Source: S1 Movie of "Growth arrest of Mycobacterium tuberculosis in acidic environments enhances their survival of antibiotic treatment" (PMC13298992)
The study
The authors use single-cell imaging of Mtb to ask how individual bacteria adjust their growth at mildly acidic pH, and whether growth state matters for survival of antibiotics such as ethambutol.

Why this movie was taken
It is the untreated (no antibiotic) control for the drug-recovery imaging. Wild-type CDC1551 was adapted to pH 5.9 medium for 4 days, with the fluorescent D-amino acid HADA added for the last 12 h. HADA enters newly made cell wall, so it marks cells that were growing then; unlabelled cells are scored as not growing then. Wall made after labelling is unlabelled. Cells were loaded into a microfluidic device (round viewing chamber, 60 µm across, less than 1 µm high, fed by flowing medium), given 1% DMSO at pH 5.9 for 2 days, then fresh unbuffered medium for 8 days. Single panel: HADA appears green; the blue image appears to be brightfield. No clock or scale bar; the frame interval and the part of the 10 days shown are not stated.

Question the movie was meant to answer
After acid adaptation without drug, what do individual HADA-labelled and unlabelled cells do once returned to unbuffered medium?

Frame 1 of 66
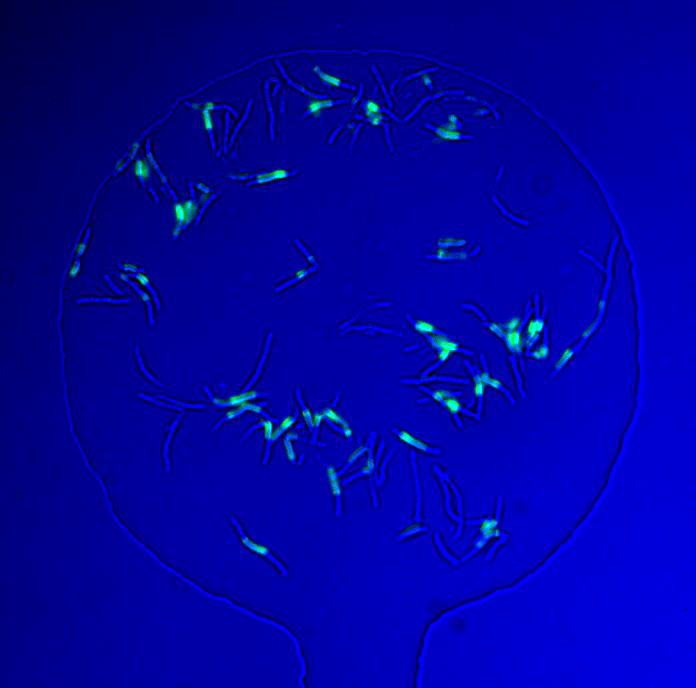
Mtb is a rod that lengthens mainly by inserting new peptidoglycan, arabinogalactan and mycolic acids near its poles, while its side walls are largely conserved; in other work its doubling time in rich medium is about a day. Mildly acidic pH, like that met in macrophage phagosomes, slows this growth unevenly between cells. Because ethambutol blocks arabinan synthesis, a cell's growth state could decide how much the drug harms it. This drug-free control asks what growing and non-growing cells do once acid is lifted. HADA records past wall synthesis, so it serves as a marker of old wall, left behind as the poles extend and shared out at division, rather than as a live growth signal.

The population is sparse, a single layer of rods a few micrometres long. Many cells have already grown since labelling: HADA is confined to short segments, with unlabelled wall extending beyond one or both ends, as polar elongation would produce. Several clusters have labelled segments at their core and unlabelled rods radiating outward, and V-shaped pairs suggest daughters still hinged after division. Rods without HADA are therefore ambiguous, since they may be cells that were not growing during labelling or descendants built from newer wall. Only following individual lineages can separate these.

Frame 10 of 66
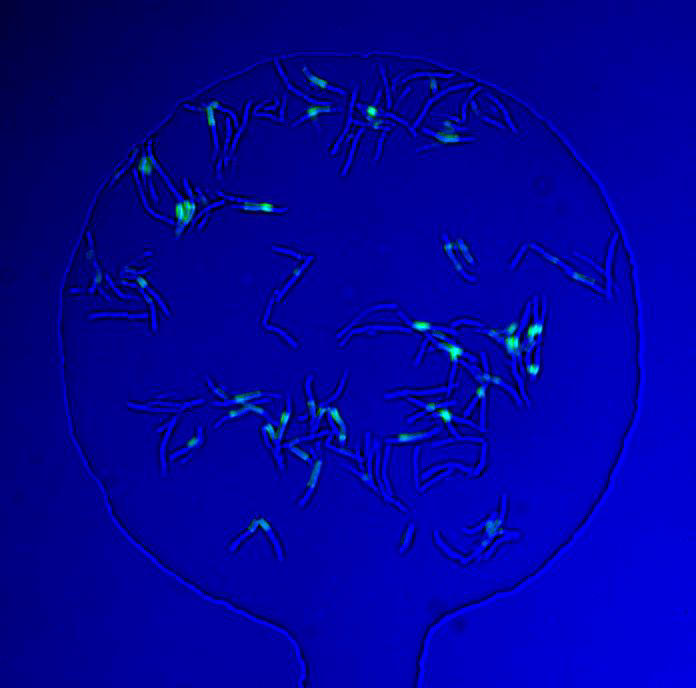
The population keeps growing and dividing, and this now includes unlabelled rods. In several clusters unlabelled wall extends further from HADA-marked segments that hardly lengthen, supporting polar growth. The isolated labelled cell near the outlet goes from a gently bent rod to a sharp V with HADA at its hinge, so it probably divided within old, labelled wall. M. smegmatis daughters snap apart in about 10 ms after septation (PMC4999543), far faster than this movie could resolve. The long unlabelled rods above the outlet likewise fold into angular chains, probably by divisions that leave daughters attached.

Not every change is growth: a loose unlabelled chain drifts and apparently joins the central V, a labelled cell arrives from elsewhere, and a labelled chain breaks free of unlabelled kin at the chamber wall. Mtb lacks flagella, so flow or pushing probably moves them.

Recovery is uneven. A faintly labelled pair in open space, one rod about 3 µm long beside another about 6 µm long, turns from frame to frame without clearly lengthening, and one short, faintly labelled rod near the outlet stays about 3.4 µm long.

HADA segments also dim without lengthening, by about a third between the first two frames alone. Polar growth would not thin the label within a segment, and so fast a drop points mainly to bleaching, with wall turnover possible as well.

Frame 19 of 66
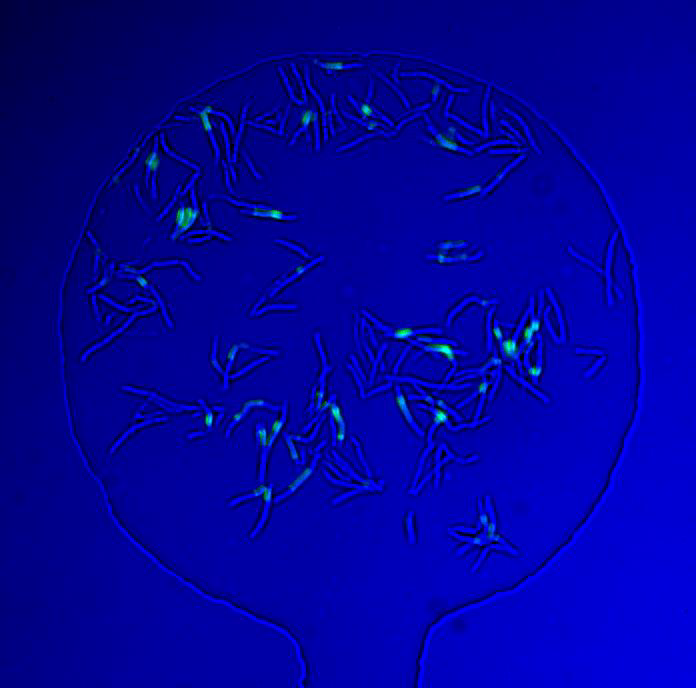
The cells are still elongating and dividing, and daughter separation now reshapes the population. The long unlabelled chain beside the outlet cluster folds into a compact star of shorter rods, and the neighbouring open-sided chain collapses into a zigzag. Septa were probably already in place, with peptidoglycan hydrolases (RipA in other mycobacterial work) and tearing of the outer wall then releasing daughters that stay partly attached.

Some links fail fully. The labelled chain already freed from the chamber wall swings across and settles in the upper group. One of two adjacent labelled cells leaves its cluster and now sits among several unlabelled rods, and at the end of the interval a small unlabelled V appears alone in open space just as a similar pair vanishes from the edge of the central cluster. Such moves scatter relatives, so proximity is a poor guide to lineage.

HADA segments remain short while unlabelled wall spreads around them, still fitting polar growth. The isolated labelled V now has more arms and touches the central cluster, so division and contact both may contribute. The short rod near the outlet still has not clearly lengthened, nor has the faintly labelled pair in open space; both are candidates for slow growth or arrest amid growing neighbours.

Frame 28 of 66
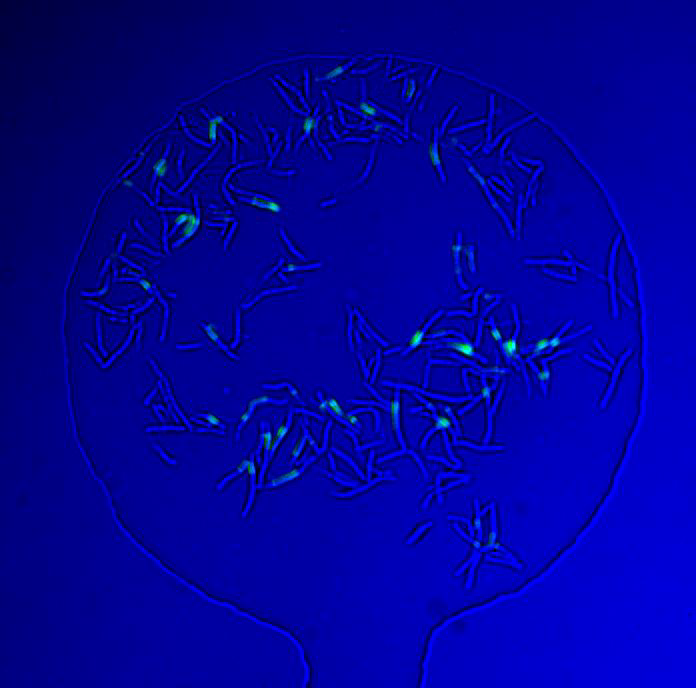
Growth and division continue, but detached cells also join up, which can imitate division. Near the chamber wall, the small unlabelled V becomes a four-armed fork in a single step early in the interval. Its total length doubles at once, from about 6 to 12 µm, and division would only rearrange existing length, so more rods must have arrived, probably from the nearby central cluster. Once assembled, the arms lengthen by roughly 15% by the end of the interval. This shows wall synthesis in these unlabelled cells now, but not whether their ancestors were growing during HADA labelling.

Daughter separation also folds the unlabelled part of a labelled chain on that side of the upper group into a compact fan of short rods, and later swings bright HADA-marked arms outward in the central cluster. The marked segments stay short.

Kin also scatter: an unlabelled pair leaves the central cluster and settles beside rods at the wall, while outlet-side clusters meet as chains unfold.

The short rod near the outlet pivots without clearly lengthening, and the faintly labelled pair also stays undivided. Given their growing neighbours, lack of nutrients is an unlikely cause; persistent arrest, damage or death remain possible.

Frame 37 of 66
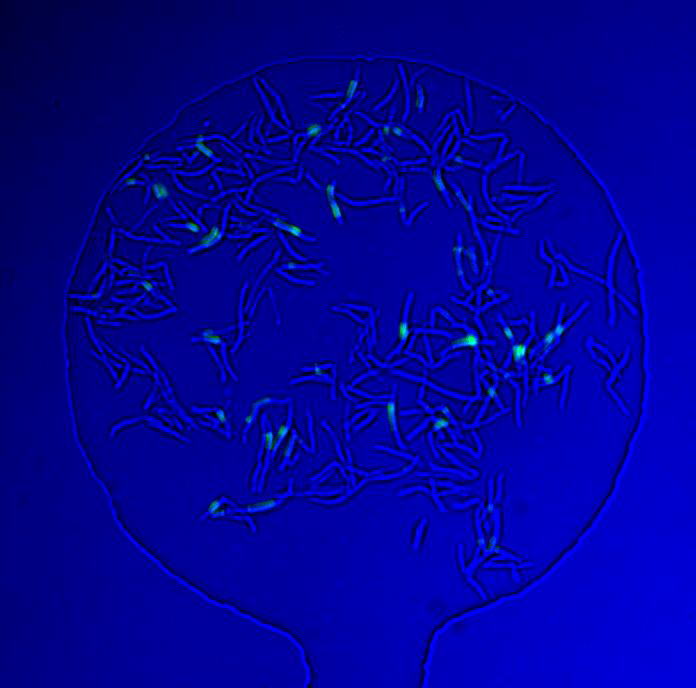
Most lineages keep elongating and dividing, now crowding into networks: outlet-side chains lengthen until the outlet star meets the central cluster about midway. Division and growth are smooth in their build-up but abrupt in their mechanical release. Beside the chamber wall, two closely aligned unlabelled rods lengthen slowly, then spring into a zigzag late in the interval, consistent with septation preceding a sudden wall tear.

In the upper group, one bowed HADA-marked stretch resolves into two separate labelled segments while unlabelled wall extends around them. This probably reflects division within old wall, sharing its marked material between daughters.

Detachment still mixes families. A bright labelled cell disappears from the outlet-side cluster as a similar one appears in the upper group, probably the same cell relocated. Later, a faintly labelled V drifts across open space and settles nearby.

The short rod near the outlet only pivots. Its prolonged lack of clear growth strengthens the case for arrest or death, but HADA cannot distinguish them.

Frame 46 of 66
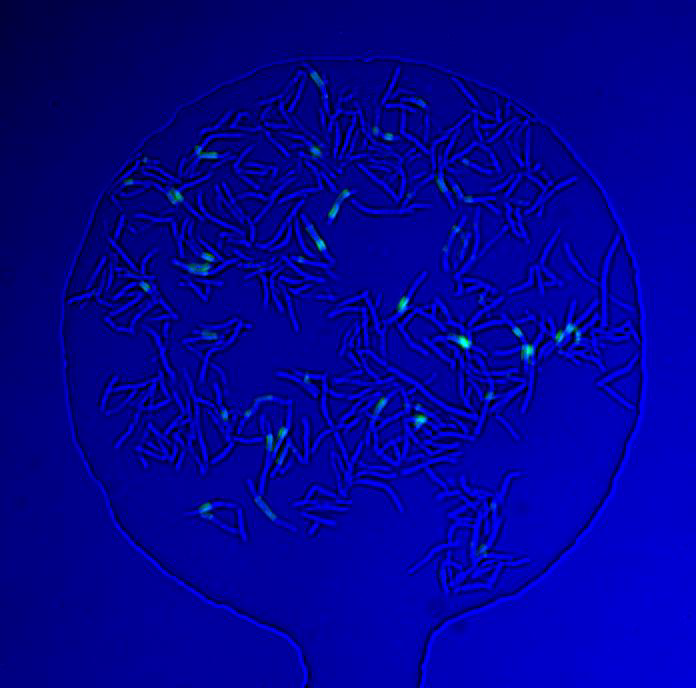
The population is now building up faster than it spreads. Each round of division adds short rods inside existing clusters, so loose chains become tight packs of side-by-side cells. In the central cluster and the clusters on the far side from it near the wall, unlabelled rods fold stepwise into fans and zigzags, while HADA stays in a few short old segments. Labelled cells are becoming a minority because growth adds unlabelled wall, so lack of label now says little about whether an ancestor was growing during labelling.

Release is still abrupt. A labelled cell swings up against the bright pair near the wall early on. Late in the interval, one of two labelled rods on the outlet side pivots away from its neighbour, having stayed linked for most of it.

The short rod near the outlet, my candidate for arrest, is joined by a chain of rods and can then no longer be identified, probably having been drawn into the outlet-side cluster. It lengthened by no more than about 5% while it could be followed, so growth was at best very slow, but its later fate is unknown. The faintly labelled pair is a clearer case: it is still two undivided rods, and the two HADA spots on the longer one remain about 2.3 µm apart.

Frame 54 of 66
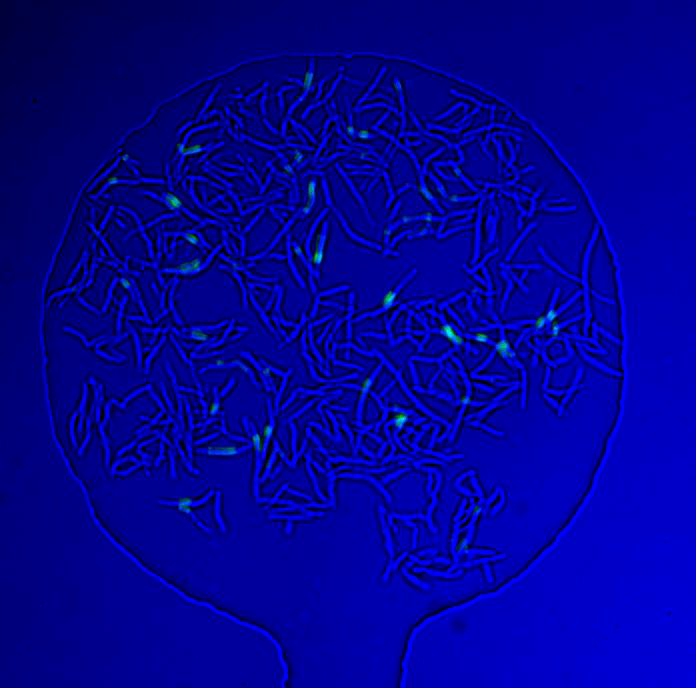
Growth is now filling the chamber, as newly divided rods bridge neighbouring clusters and shrink the open spaces between them. This fits continued polar wall synthesis in most visible lineages. An unlabelled V near the wall bends into an open bracket, then folds stepwise into a compact polygon, probably because several septa break one after another while links between daughters persist.

Labelled cells rearrange abruptly too. In the upper group, two labelled segments that lie side by side at first part again, and a labelled rod swings alongside its neighbour before flipping away. The brightest HADA patch suddenly opens into a longer stretch; polar growth would not lengthen old wall this way, so labelled pieces lying side by side probably hinged apart.

Late in the interval the outlet-side cluster unfolds into loops that reach the central network, so growth pressure and daughter release probably act together. One candidate for arrest persists in this crowd: the faintly labelled pair is dragged sideways as neighbouring chains move, yet shows no clear elongation or division.

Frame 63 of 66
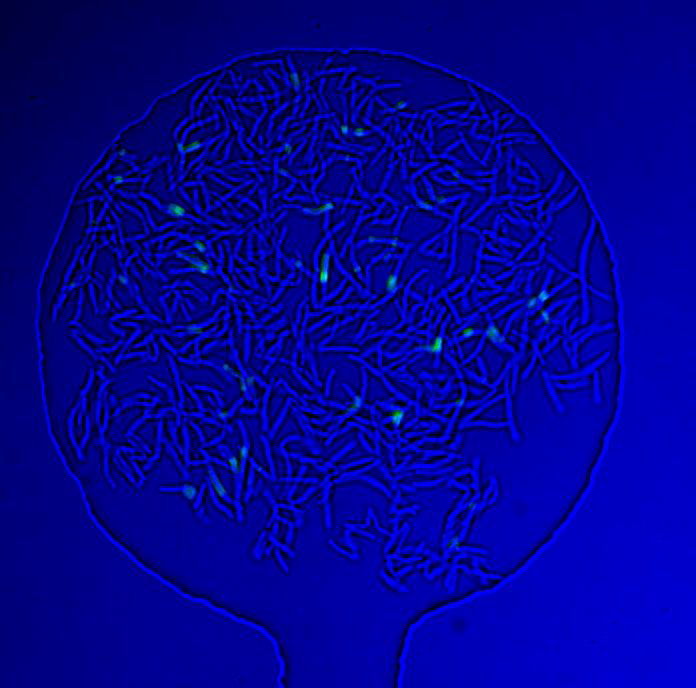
The bacteria are still growing fast enough to close many inner gaps, and crowding does not visibly halt them. Unlabelled rods elongate and divide into the large void between the upper and central groups, then largely fill it by the end. Chains also advance toward the outlet and reach the previously separate labelled V. Medium flowing past the chamber probably keeps these dense cells fed.

The bright HADA stretch that opened earlier now bends into an L within the first part of the interval and stays angled. This supports my reading of division within old wall, with daughters still hinged. A labelled rod in the upper group instead swings sideways late, as neighbours crowd in, so pushing could explain it as well as daughter release.

HADA-marked segments neither multiply nor lengthen appreciably while unlabelled rods accumulate, still fitting polar growth with conserved side wall. The faintly labelled pair still shows no clear growth as rods close in around it, so resumed growth is not universal even among cells that took up HADA. Recovery is vigorous overall, but lineages that started unlabelled can no longer be separated by eye.

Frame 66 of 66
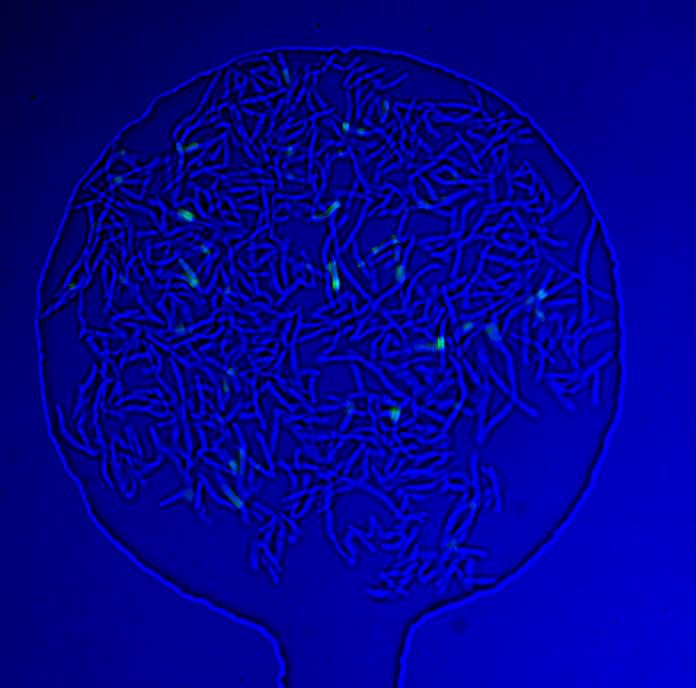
The population ends the movie still growing, but most of the change in this short interval is rearrangement. Unlabelled rods at the advancing front toward the outlet and along the remaining empty side pocket lengthen or swing outward, and a ladder-like set of rods there reorganizes into long angled arms. Several gaps persist among the inner clusters, because shifting chains open spaces as well as fill them.

A labelled rod beside the V midway toward the outlet swings abruptly to a new stable position, either from daughter release or from neighbours pushing, while the V itself stays in place. In the upper centre, two HADA spots joined by dimmer wall swing together. They belong to the longer rod of the faintly labelled pair present since the start, and are still about 2.3 µm apart, so the wall between them has been conserved throughout. They may mark its growing ends at the time of labelling, since unlabelled wall lies beyond both.

Overall, drug-free recovery is vigorous: total cell length in the chamber has risen at least threefold since the first frame. Many early unlabelled rods clearly grew. Whether those rods were non-growing during labelling, or descend from labelled cells, needs lineage tracking.

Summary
Mtb grows by adding wall mainly near its poles, then divides, often leaving daughters attached until the wall tears. This population does both throughout; with no clock, times are frame numbers. In frame 1, sparse rods already carry unlabelled wall beyond HADA-marked segments, so growth had begun before the movie starts. By frame 19, chains elongate and fold abruptly into V's, stars and zigzags, which fits septation followed by sudden, incomplete release. By frame 37, clusters merge into networks, and some detached cells probably move by flow or pushing. By frame 54, unlabelled rods bridge most clusters. By frame 66 they form a dense layer across most of the chamber, with gaps remaining among clusters and toward the outlet. Total cell length in the chamber rises at least threefold, a doubling about every 38 frames or faster.

HADA segments stay few and short, as expected if old wall is conserved while new wall is added elsewhere. They also fade, by about a third between the first two frames alone, which points mainly to bleaching. Label also fades in cells that barely grow in the companion ethambutol movie, so fading is not a measure of growth. Crowding does not visibly stop growth, probably because flowing medium feeds the cells.

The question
The movie answers this partly. Many labelled cells resume or continue growth: unlabelled wall extends from HADA segments in frames 1–37, and some appear to divide within labelled wall. Many unlabelled rods also grow and divide; near the wall, an unlabelled fork lengthens by roughly 15% between frames 21 and 28. That fork was assembled when detached cells joined, so it is not one clean lineage.

Not every labelled cell recovers visibly. A faintly labelled pair can be followed through nearly the whole movie without clear elongation or division.

The movie does not show clearly that cells scored as non-growing during labelling recover. Unlabelled rods are already numerous and mixed with labelled kin in frame 1, so some could be descendants of labelled cells. The medium switch is not marked, so growth before and after acid removal cannot be separated. The companion ethambutol movie opens with many cells labelled along most of their length. If both movies start at drug washout, the unlabelled ends seen here were probably added during the two drug-free days at pH 5.9. Relative lag, growth rate and survival need tracking from the moment of loading.

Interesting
1. Recovery is uneven even among labelled cells. In the faintly labelled pair, the longer rod keeps two HADA spots about 2.3 µm apart from frame 1 to 66, and neither rod clearly lengthens or divides while it can be outlined. Unlabelled wall beyond the spots suggests that the longer rod grew after labelling and then stopped. A short, faintly labelled rod near the outlet lengthens by no more than about 5% in frames 1–37. Uptake of HADA may therefore not predict later growth. I am fairly confident that these cells lag, but three cells prove little and arrest cannot be told from death. Lineage tracking of length against initial HADA, with a viability reporter, would test it.

2. Many HADA segments in frame 1 are continuous blocks about 2–3 µm long, judged against the 60 µm chamber, and not paired polar caps. HADA is known to label Mtb side wall as well as poles, and in M. smegmatis such single D-amino acid probes partly report L,D-transpeptidase remodelling (PMC6191288). HADA uptake here may therefore report remodelling as well as growth, so a labelled cell need not have been elongating. Confidence is moderate for side-wall label and low for its cause here. Short pulses, transpeptidase mutants and super-resolution imaging would test it.

3. Daughters often stay linked, then hinge or detach suddenly, and loose cells also rejoin other groups. Separation could shape clumping and dispersal independently of growth, and joining can be mistaken for division. I am confident about the abrupt movements but less so about their cause. Septum and membrane reporters, faster imaging and RipA depletion could separate wall tearing from pushing.

